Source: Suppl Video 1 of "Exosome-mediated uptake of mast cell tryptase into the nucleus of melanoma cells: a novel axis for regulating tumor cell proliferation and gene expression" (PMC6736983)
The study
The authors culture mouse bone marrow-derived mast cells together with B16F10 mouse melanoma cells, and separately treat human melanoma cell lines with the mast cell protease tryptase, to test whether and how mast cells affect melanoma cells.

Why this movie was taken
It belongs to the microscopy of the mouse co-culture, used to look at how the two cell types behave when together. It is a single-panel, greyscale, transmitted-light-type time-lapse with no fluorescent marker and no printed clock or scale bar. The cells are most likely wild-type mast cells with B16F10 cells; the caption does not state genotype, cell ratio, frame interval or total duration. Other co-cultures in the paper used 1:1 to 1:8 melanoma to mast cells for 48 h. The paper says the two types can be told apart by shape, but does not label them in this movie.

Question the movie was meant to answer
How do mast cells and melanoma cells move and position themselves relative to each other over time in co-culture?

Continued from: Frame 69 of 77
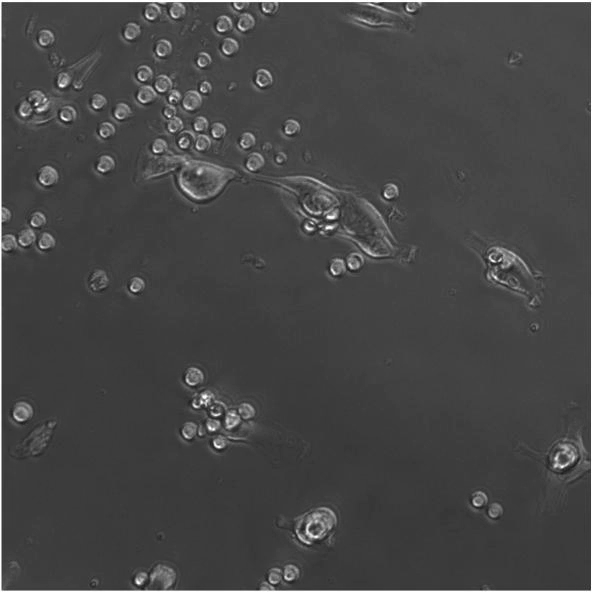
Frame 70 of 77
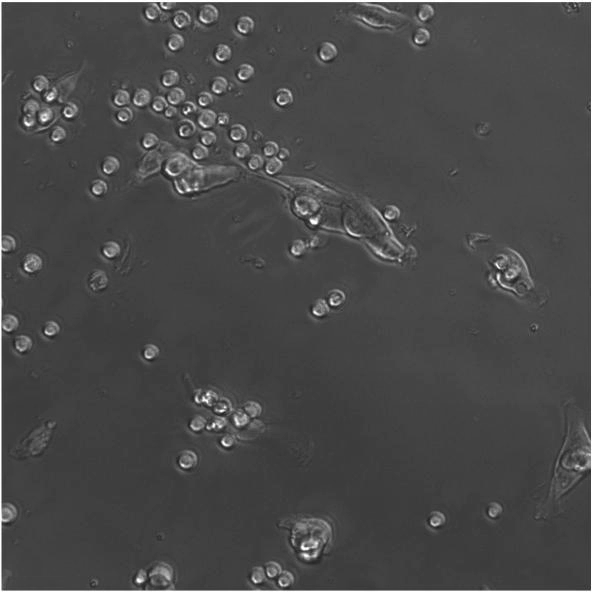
Melanoma cells are respreading across the dish while weakly held mast cells keep exchanging. At the lower right, the compact mass flattens into a broad, tapered sheet, so injury there is now unlikely; earlier spikes were probably retraction fibres or new protrusions. In the left melanoma, the teardrop becomes an angular sheet with a round body overlapping its rear, either a mast cell on top or a nucleus. So many changes in one step suggest a longer recording gap.

The mast cell pair under the central group drifts clear, confirming its slowing was not capture. Two of that group's attached mast cells apparently detach too. Others line the bridge between left and central melanoma cells and thicken the loose crowd above the left cell, which now holds about thirty mast cells, mostly off the visible melanoma surface. About seven more crowd the upper-left cell. The lower ring holds its place as free cells pass.

The right-hand melanoma cell rounds, leaving a bright edge where its tail tip was; either the tail has torn or its middle has thinned out of sight. The bottom mass turns ragged and lobed, its internal body no longer distinct, so stable engulfment looks less likely.

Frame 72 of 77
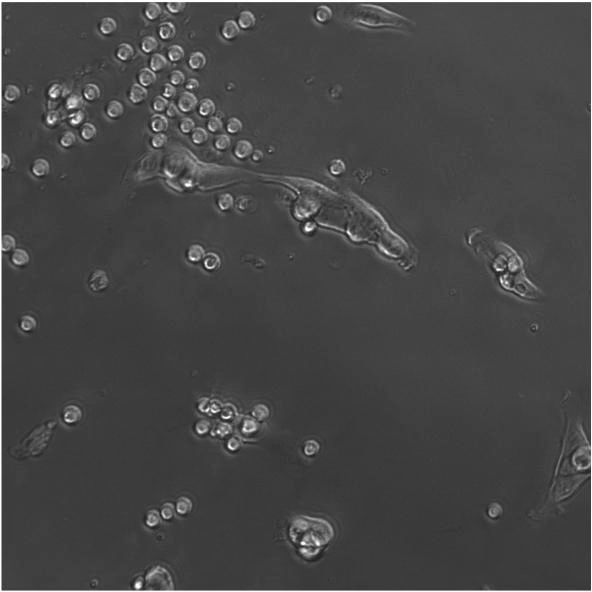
The melanoma cell at upper left is towing its mast cells against the flow. It draws in its long process and gathers beneath them, while about seven mast cells shift with it toward the left melanoma cell; a free pair and trio drift the opposite way, as does loose debris. Drift alone cannot explain this. The lower ring also edges slightly against the flow as its upper melanoma process disappears.

Mast cells leave the bridge, sliding one or two cell diameters along the left melanoma margin, then nearly stop against the crowd above that cell by frame 72. They are repacked rather than swept away, far slower than the free cells. Most of this crowd lies off the visible melanoma, so weak mutual adhesion or sheltered flow could hold it. In the central group, two neighbours and an edge cell drift off, but one bright mast cell stays at the lower margin.

The right-hand melanoma respreads into a spindle continuous with the bright edge left behind, so its tail had thinned rather than torn; three mast cells stay on it. The bottom mass smooths and again shows rounded bodies, so overlapping sister cells, overlying mast cells, blebbing and engulfment all remain possible.

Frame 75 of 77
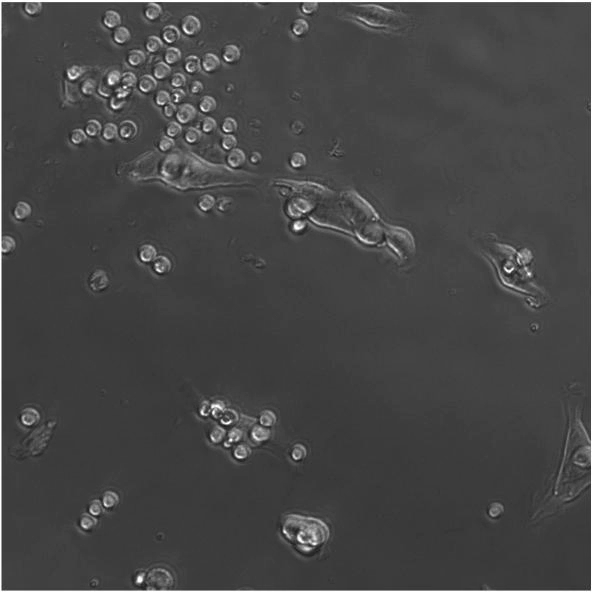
The upper-left melanoma cell is pushing into the mast cell crowd beside it, which strengthens the case for towing. It spreads against the drift: several mast cells advance with its front while others stay over its thin rear, now visible as a stretched sheet. The crowd itself has become almost stationary: more than half of its cells stay within half a cell diameter at each step while free cells pass by several diameters. It lies mostly on bare surface, so mast cell to mast cell contact or sheltered flow must hold much of it. Four mast cells below the upper-left cell line up with little net movement, then slip back with the drift in the last step, so that alignment was not capture.

The left melanoma cell spreads while its bridge to the central group thins and parts. Its round body now lies smoothly within the flattened sheet, favouring a nucleus over a mast cell on top. In the central group, clefts sharpen and the end cell draws in its tip, yet a mast cell keeps its place at the lower margin.

The lower ring edges against the drift with a thin process trailing, while free pairs and trios move the other way. A lone mast cell nears it unusually slowly, though another sits still on bare surface. The right-hand melanoma reshapes with mast cells on its flank; the bottom mass stays compact, unresolved.

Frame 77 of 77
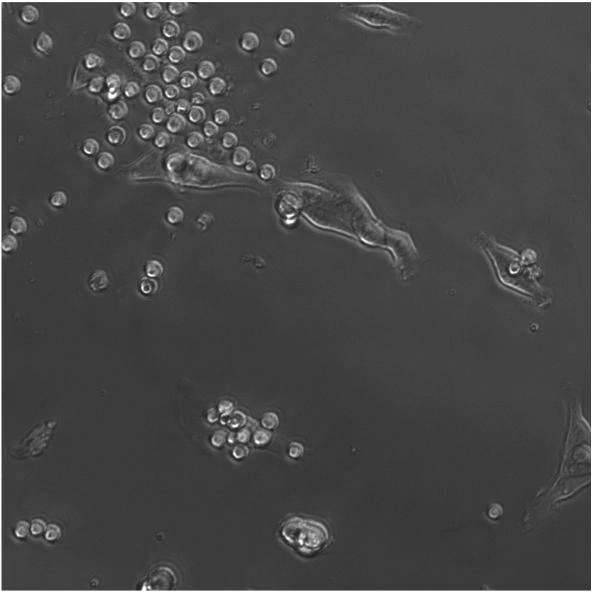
The upper-left melanoma cell is still hauling its mast cells against the flow. Its rear margin retracts toward the crowd, and two mast cells over that rear move with it while free cells drift down and left. The crowd above the left melanoma cell ends at about thirty mast cells, roughly twice its size at frame 61, and mostly holds its place. The line of four mast cells below breaks apart, its outermost cell leaving first, confirming weak attachment. A lone mast cell drifts to the left melanoma's tip and almost stops, but one frame step cannot prove capture.

The left melanoma's round body gains a sharper, raised rim, so I was too ready to favour a nucleus; an overlying cell is possible again. Central clefts soften and the end cell re-extends a frayed tip, while a mast cell stays beneath the group's rounded end. The lower ring barely moves as a free trio drifts away.

The filming ends with intact, motile melanoma cells. Drift, reversible adhesion, mast cell to mast cell packing and towing explain most mast cell positioning; chemotaxis and mediator release remain untested. The bottom mass ends compact, its probable daughters never having clearly separated and spread.

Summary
Melanoma cells anchor, crawl and divide, while loosely attached mast cells drift, stick and detach. Contacts already exist at frame 1. By frame 11 many free mast cells have left, and the row along the left melanoma pair has broken up by frame 19. From about frame 20 a mast cell cluster forms over the lower melanoma cell; it shifts position but persists to frame 77 with changing membership. Free mast cells and debris share drift directions (frames 42–59), so flow probably delivers most mast cells and adhesion retains some. The melanoma cells repeatedly retract, probably by actomyosin tension, and respread. About eight probable divisions occur, most under or near mast cell contact: bottom and central cells at frame 4, right-hand bridge cell at frame 5, central group at frame 14, upper-left and left around frames 46–49, right edge at frame 52 and lower right around frame 59. A loose mast cell crowd above the left melanoma cell roughly doubles, from about 16 cells at frame 61 to about 30 at frame 77, and becomes nearly stationary, while the upper-left melanoma cell hauls mast cells against the drift (frames 70–77). No obvious widespread melanoma death follows. Frame interval is unknown, so speeds and durations cannot be given.

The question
The movie answers this partly. Mast cells repeatedly sit on or beside melanoma cells (frames 1, 38, 55, 66, 77), but individual contacts range from brief to persistent. Free mast cells mostly move with the flow (frames 42, 51), and some pass or leave melanoma cells without being captured (frames 65–70). Melanoma cells move by crawling, and attached mast cells move with them (frames 22–28, 70–77). Position therefore reflects drift, selective adhesion, mast cell packing and towing. Immobility alone does not prove melanoma binding: one small pair stays near the same place from frame 1 to 62, at first on bare surface. Chemotaxis is neither shown nor excluded, because there is no melanoma-free control, flow is uncontrolled and the cells are unlabelled. Mast cell effects on melanoma cannot be judged. In other work, recombinant mouse tryptase reduced B16F10 proliferation [PMC7317424]; the divisions here show only that contact does not stop division outright.

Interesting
Crawling melanoma cells appear to tow mast cells. Clusters move with melanoma margins, sometimes against drift (frames 55–59, 70–77). This could prolong local exposure to mast cell mediators. I am moderately confident of towing; its consequence is speculation. Labelled cells in still medium, with integrin or adhesion-molecule blockade, would test it.

Mast cells held on melanoma often look brighter and more irregular than free ones (central group, frames 38, 55 and 66). This could mean activation, granule release or death, but sitting higher on another cell also alters refraction. My confidence in a biological change is low. Fluorescent avidin for exposed granules, plus a viability dye and confocal imaging, would separate these.

The bottom sphere splits in two at frame 4, yet its products stay pressed together, never settle into a spread form and later show rounded internal bodies (frames 38, 55, 66, 77). Overlapping sister cells, failed separation with several nuclei, vacuoles, overlying mast cells or an engulfed cell could explain this; engulfment is only a guess. Differently labelled membranes, a DNA dye and confocal sections would decide.

